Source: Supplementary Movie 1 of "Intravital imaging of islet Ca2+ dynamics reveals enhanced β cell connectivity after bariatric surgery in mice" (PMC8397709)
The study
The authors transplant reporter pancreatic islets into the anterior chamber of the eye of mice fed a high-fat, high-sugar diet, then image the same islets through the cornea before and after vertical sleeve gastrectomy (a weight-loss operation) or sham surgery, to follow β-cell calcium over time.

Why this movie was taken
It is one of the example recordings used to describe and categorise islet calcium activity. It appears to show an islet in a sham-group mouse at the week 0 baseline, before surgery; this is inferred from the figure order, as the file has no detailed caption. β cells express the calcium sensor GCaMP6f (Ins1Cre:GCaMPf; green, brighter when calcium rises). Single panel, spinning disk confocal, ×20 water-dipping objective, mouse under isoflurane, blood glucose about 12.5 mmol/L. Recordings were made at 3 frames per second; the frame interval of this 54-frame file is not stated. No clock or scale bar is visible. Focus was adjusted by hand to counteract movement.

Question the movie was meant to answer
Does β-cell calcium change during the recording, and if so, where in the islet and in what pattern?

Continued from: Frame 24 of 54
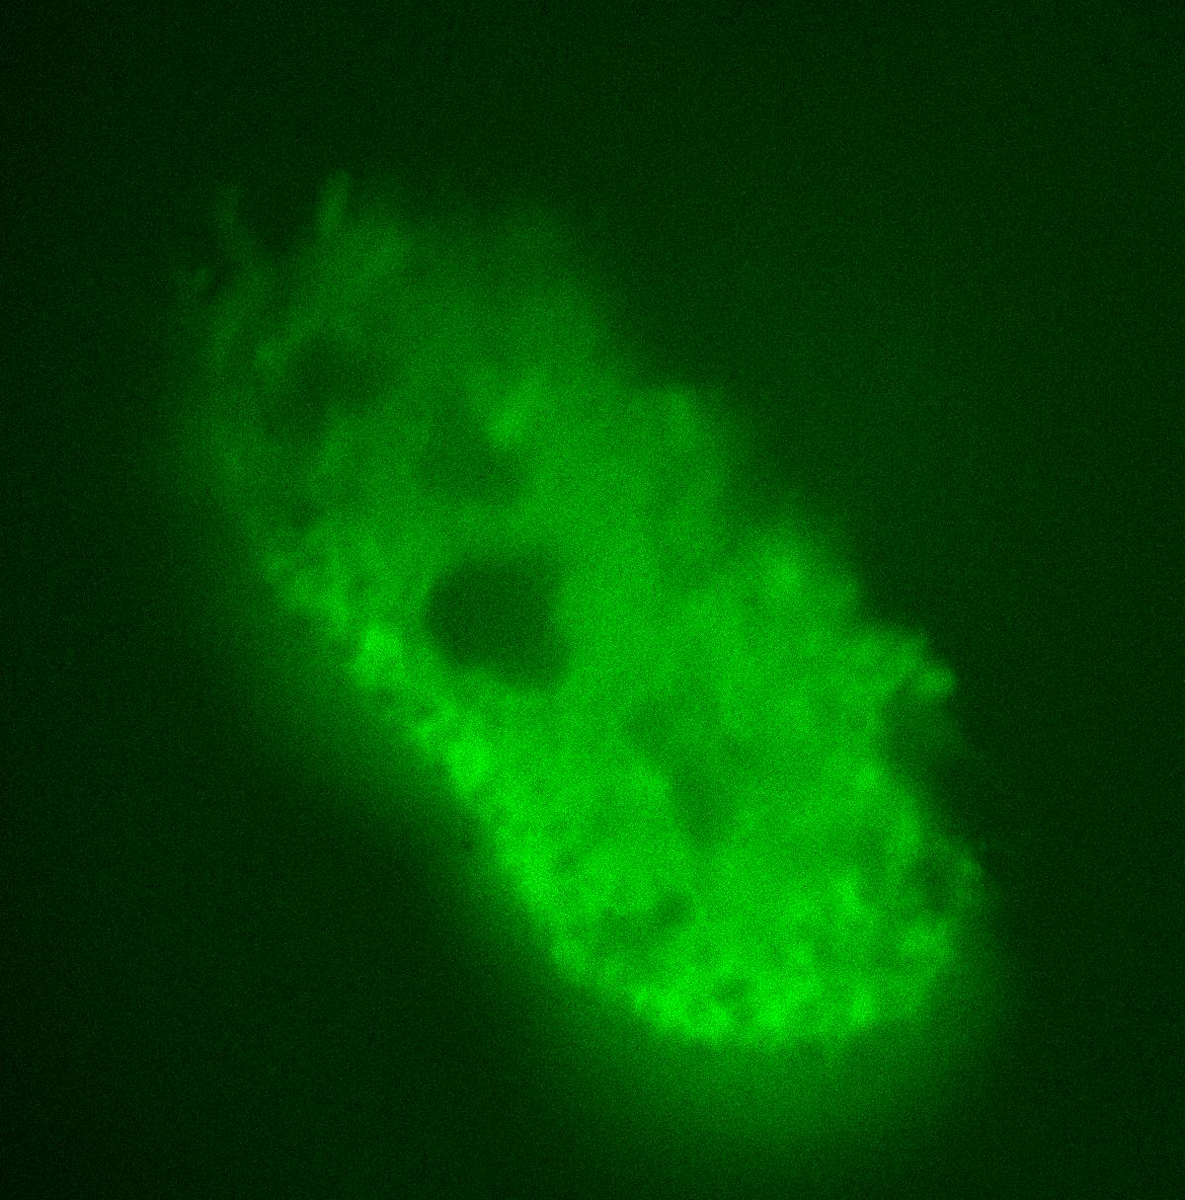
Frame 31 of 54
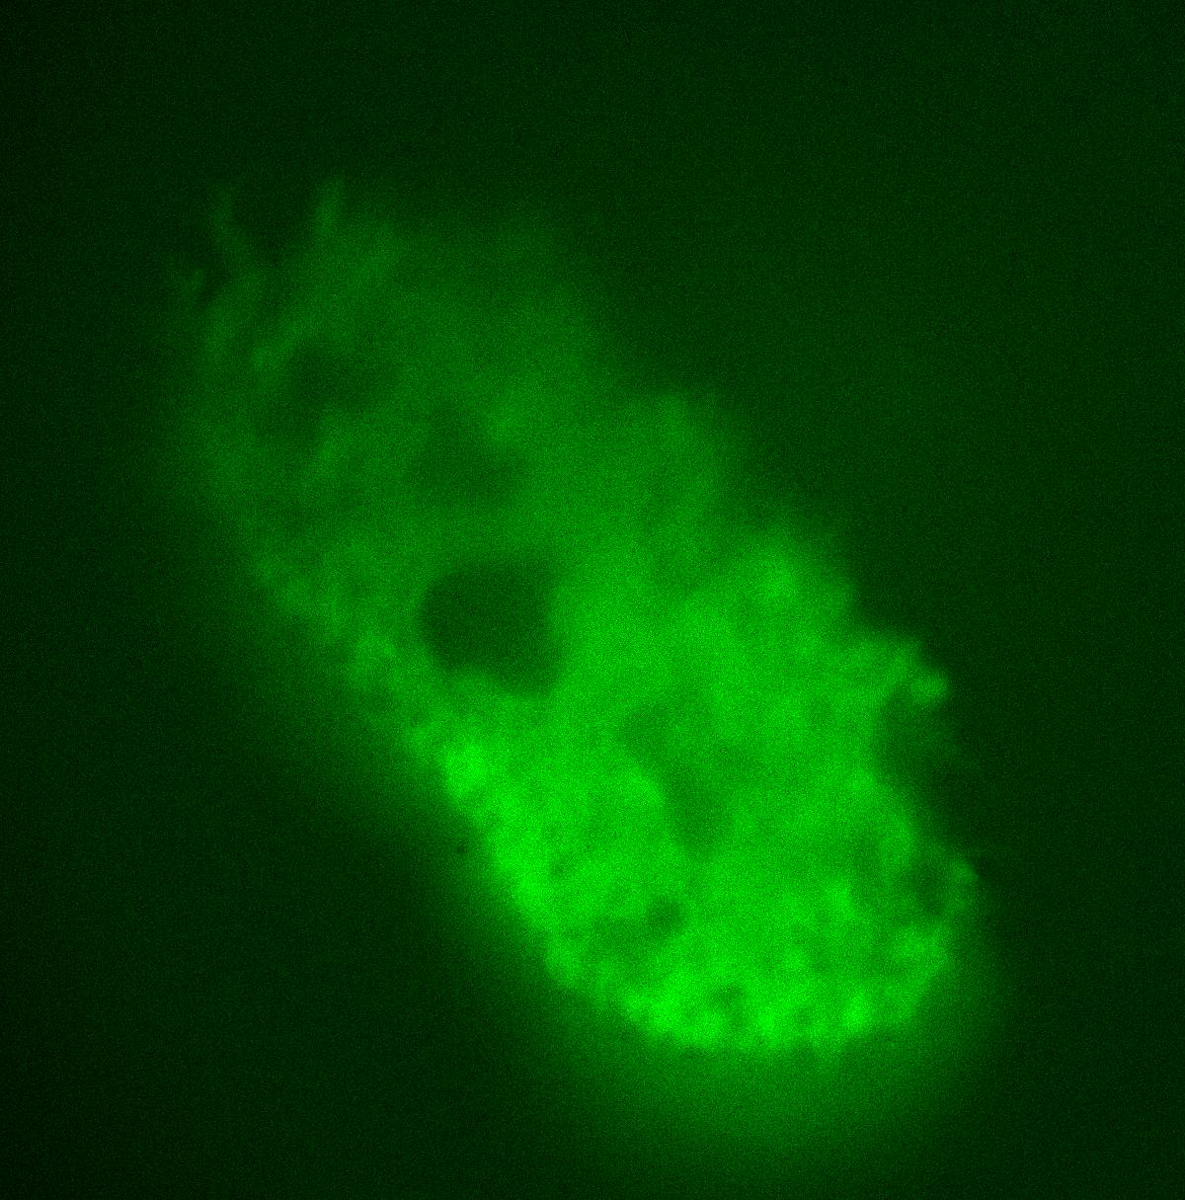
The β cells beyond the central gap are leaving their active phase in sequence, from the far end inward, while those in the rounded half stay in it. The outermost far end is already close to its opening level by frame 26. The margin beside the gap brightens once more in frame 25, then loses more than half its rise by frame 28, and the tissue between it and the far end declines more gradually through frame 31. The rounded half stays roughly 70–85% above its opening level; its slight brightening in frame 31 is shared by the whole field, so it is not a clear calcium rise. The gap keeps its outline and the loss is regional, so focus cannot explain it.

The cells recruited last are thus the first to recover, so their active phase is shorter and the fall does not follow the order of the rise. In isolated mouse islets, by contrast, leading cells are described as both depolarizing and repolarizing first (PMC11820133). Probably firing stops here as potassium channels reopen, calcium entry drops, and pumps clear the remainder. The split may reflect weaker connexin36 coupling around the gap or a regional difference in glucose metabolism; the movie cannot separate these.

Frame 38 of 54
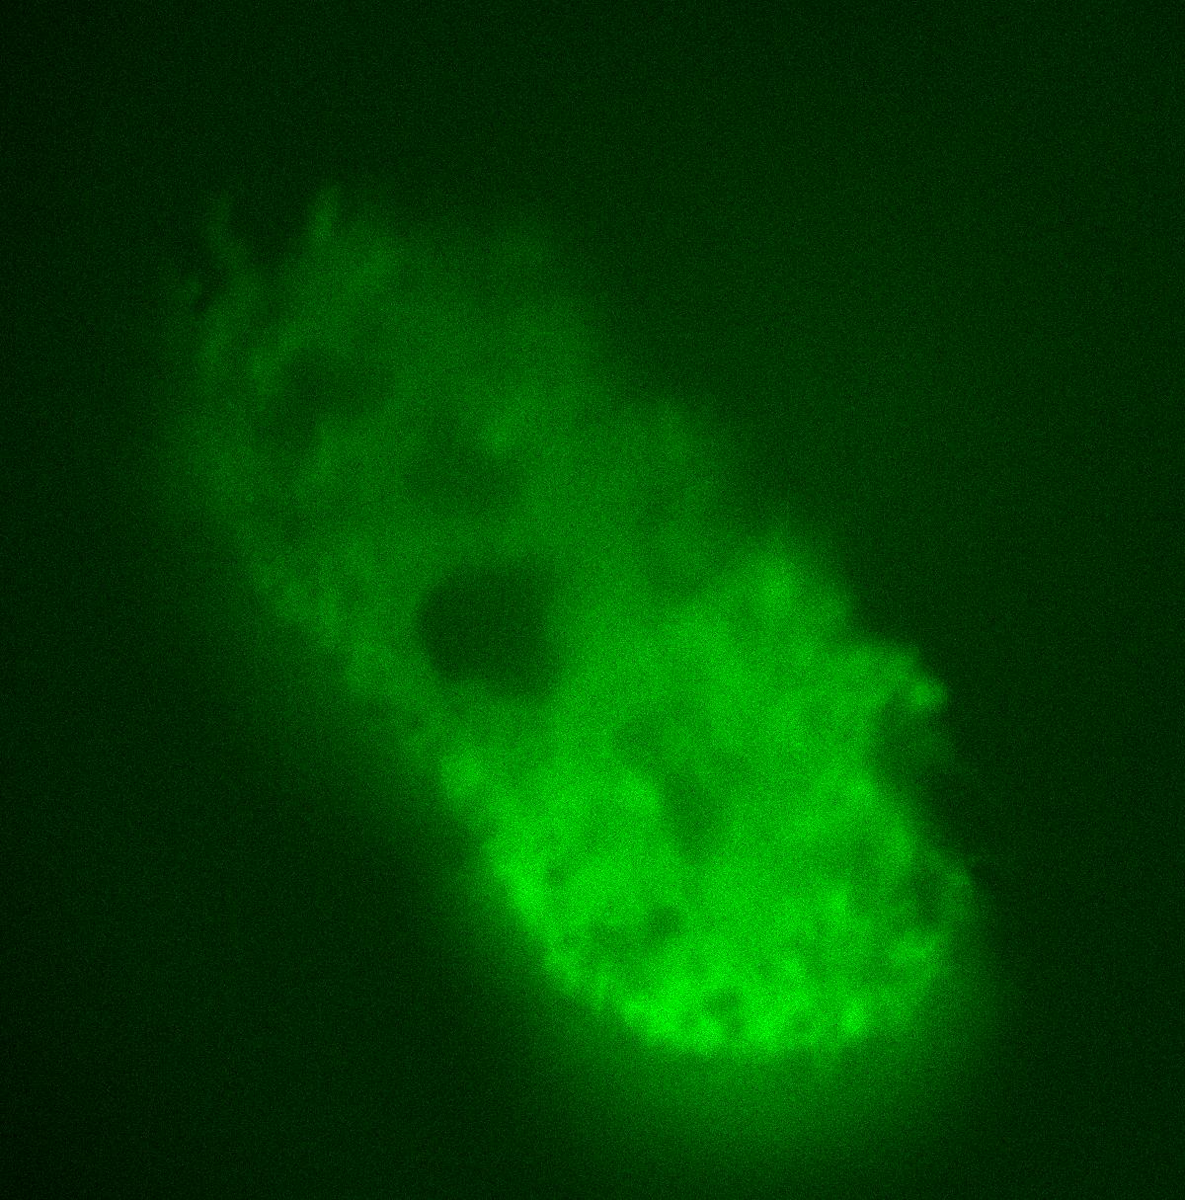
The β cells are recovering progressively from the far end toward the rounded end, so the recovery border now cuts into the half that was still active. On both sides of the central gap, GCaMP signal falls steadily from frame 31 to 38, and the margin group that was among the brightest at frame 31 fades. The rounded end and the tissue by the notch stay high, and their fine detail stays sharp there, so a general loss of focus is unlikely.

Recovery thus runs roughly opposite to the rise: late-recruited cells tend to switch off first, giving the rounded half the longest active phase. That fits a gradient in excitability or glucose metabolism, with KATP channels perhaps reopening sooner at the far end. Repolarized cells may also draw current from active neighbours through connexin36 junctions, helping to move the border. The persistent contrast across it suggests that any such coupling is not yet enough to silence the rounded half.

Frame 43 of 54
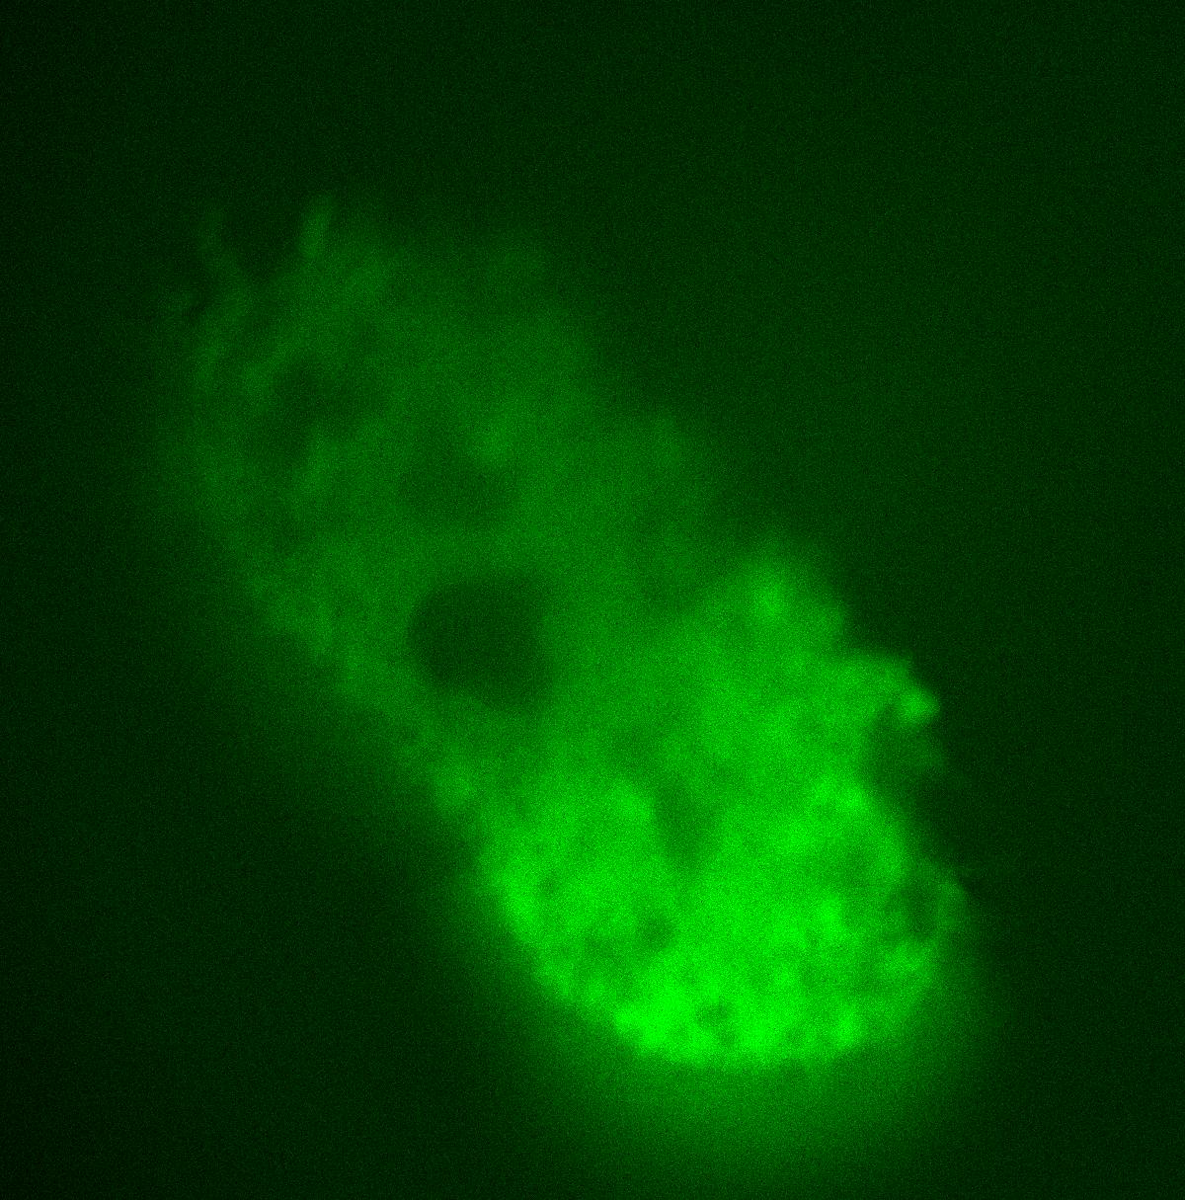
The β cells of the rounded end are raising their calcium again before they have recovered, while those beyond the central gap stay low. GCaMP signal across the rounded half dips briefly in frame 39 and rebounds in frame 40. It then climbs at the end margin from frame 41, most strongly in frame 42, and nearer the notch in frame 43. The end margin goes from about 85% to slightly more than twice its opening level, the highest seen so far. A rise confined to this half is hard to explain by movement alone. Meanwhile the band of cells facing the gap keeps losing calcium through frame 42, so the recovery border creeps on while the cells behind it surge.

Probably a fresh burst of firing is adding calcium entry to an unfinished active phase; release from the endoplasmic reticulum could contribute. The surge moves from the end margin toward the notch, whereas the first rise began by the notch, so the leading place is not the same for both. The far-end cells do not follow as they did in the first wave. They may still be held below threshold by open potassium channels, or poorly coupled across the gap region, or the spread may simply not have reached them yet.

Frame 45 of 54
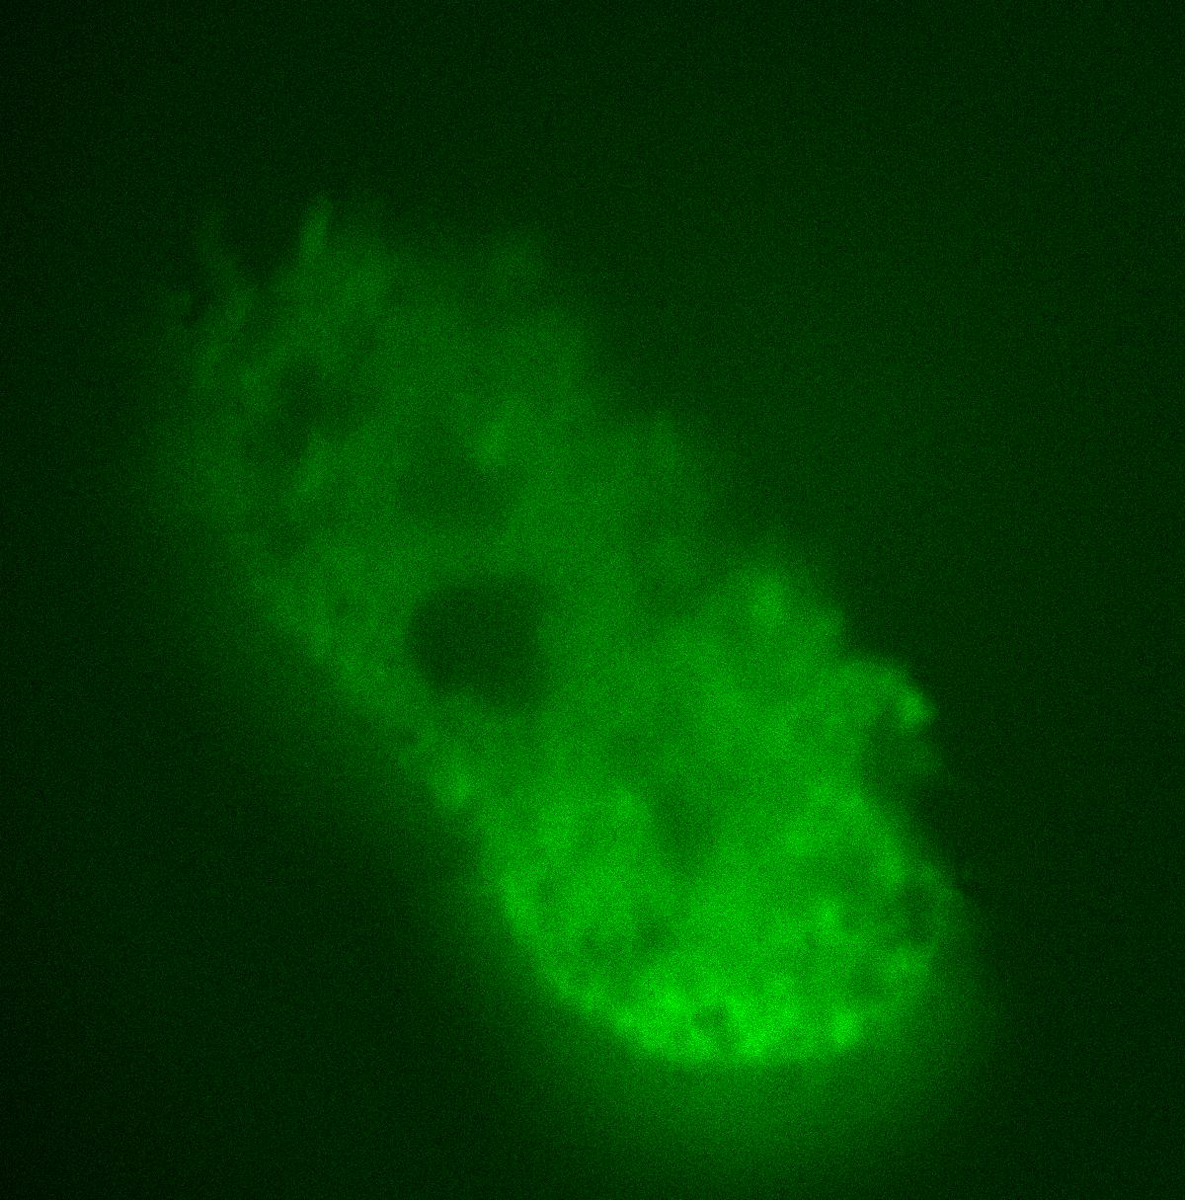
The β cells of the rounded half are now switching off together, so the second rise was a short surge rather than a new islet-wide wave. GCaMP signal falls through this half in frame 44 and further in frame 45, from the tissue by the notch to that facing the central gap; a brief brightening of the whole field partly masks the first step. By frame 45 most of this half has lost about two fifths of its rise and the end margin, which stays highest, about a third. The far end barely changes and the outlines hold, so general dimming or focus loss is unlikely.

What distinguishes this fall is its synchrony rather than its speed. Outer far-end cells dropped just as fast when they recovered, but that side switched off in sequence; here the whole half falls within the same two frames, which suggests that many coupled cells stopped firing at nearly the same time. In other β cells, high calcium activates potassium currents, and pumping it out consumes ATP, which favours KATP opening; the surge may thus have hastened its own end. The far end was not recruited before the fall began, so simple delay now looks less likely than low excitability or poor coupling.

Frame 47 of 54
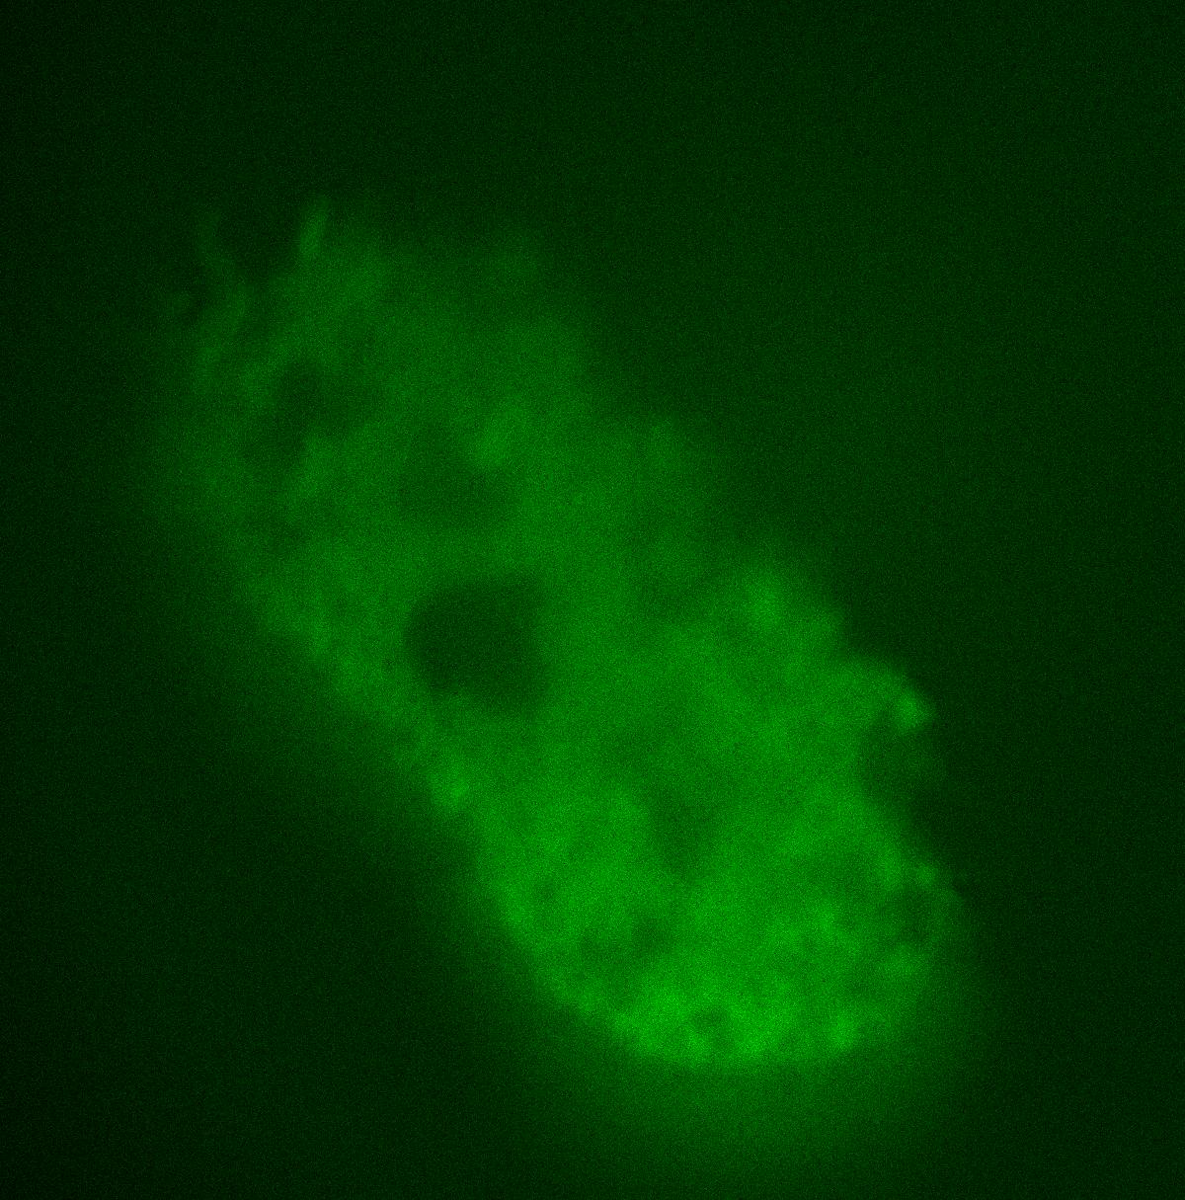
The β cells of the rounded half are completing their switch-off, bringing the islet back toward a uniform low-calcium state. GCaMP signal falls across this half in frame 46 and again in frame 47. The end margin, until now the most active zone, loses much of its lead, while the cells beyond the central gap hardly change. Slight softening in frame 47 may add a little to the dimming, but the loss remains regional.

The cells decline broadly in parallel, without the moving border seen earlier, which supports shared repolarization through coupling. Calcium channels have probably closed, leaving plasma-membrane and endoplasmic reticulum pumps to clear the remaining calcium; the sensor's own decay could lengthen the tail if frames are closely spaced. The end margin stays modestly brighter, so either clearance is unfinished there or those cells carry more reporter. The rounded half was thus recruited early and recovers last, whereas the far end had a shorter active phase.

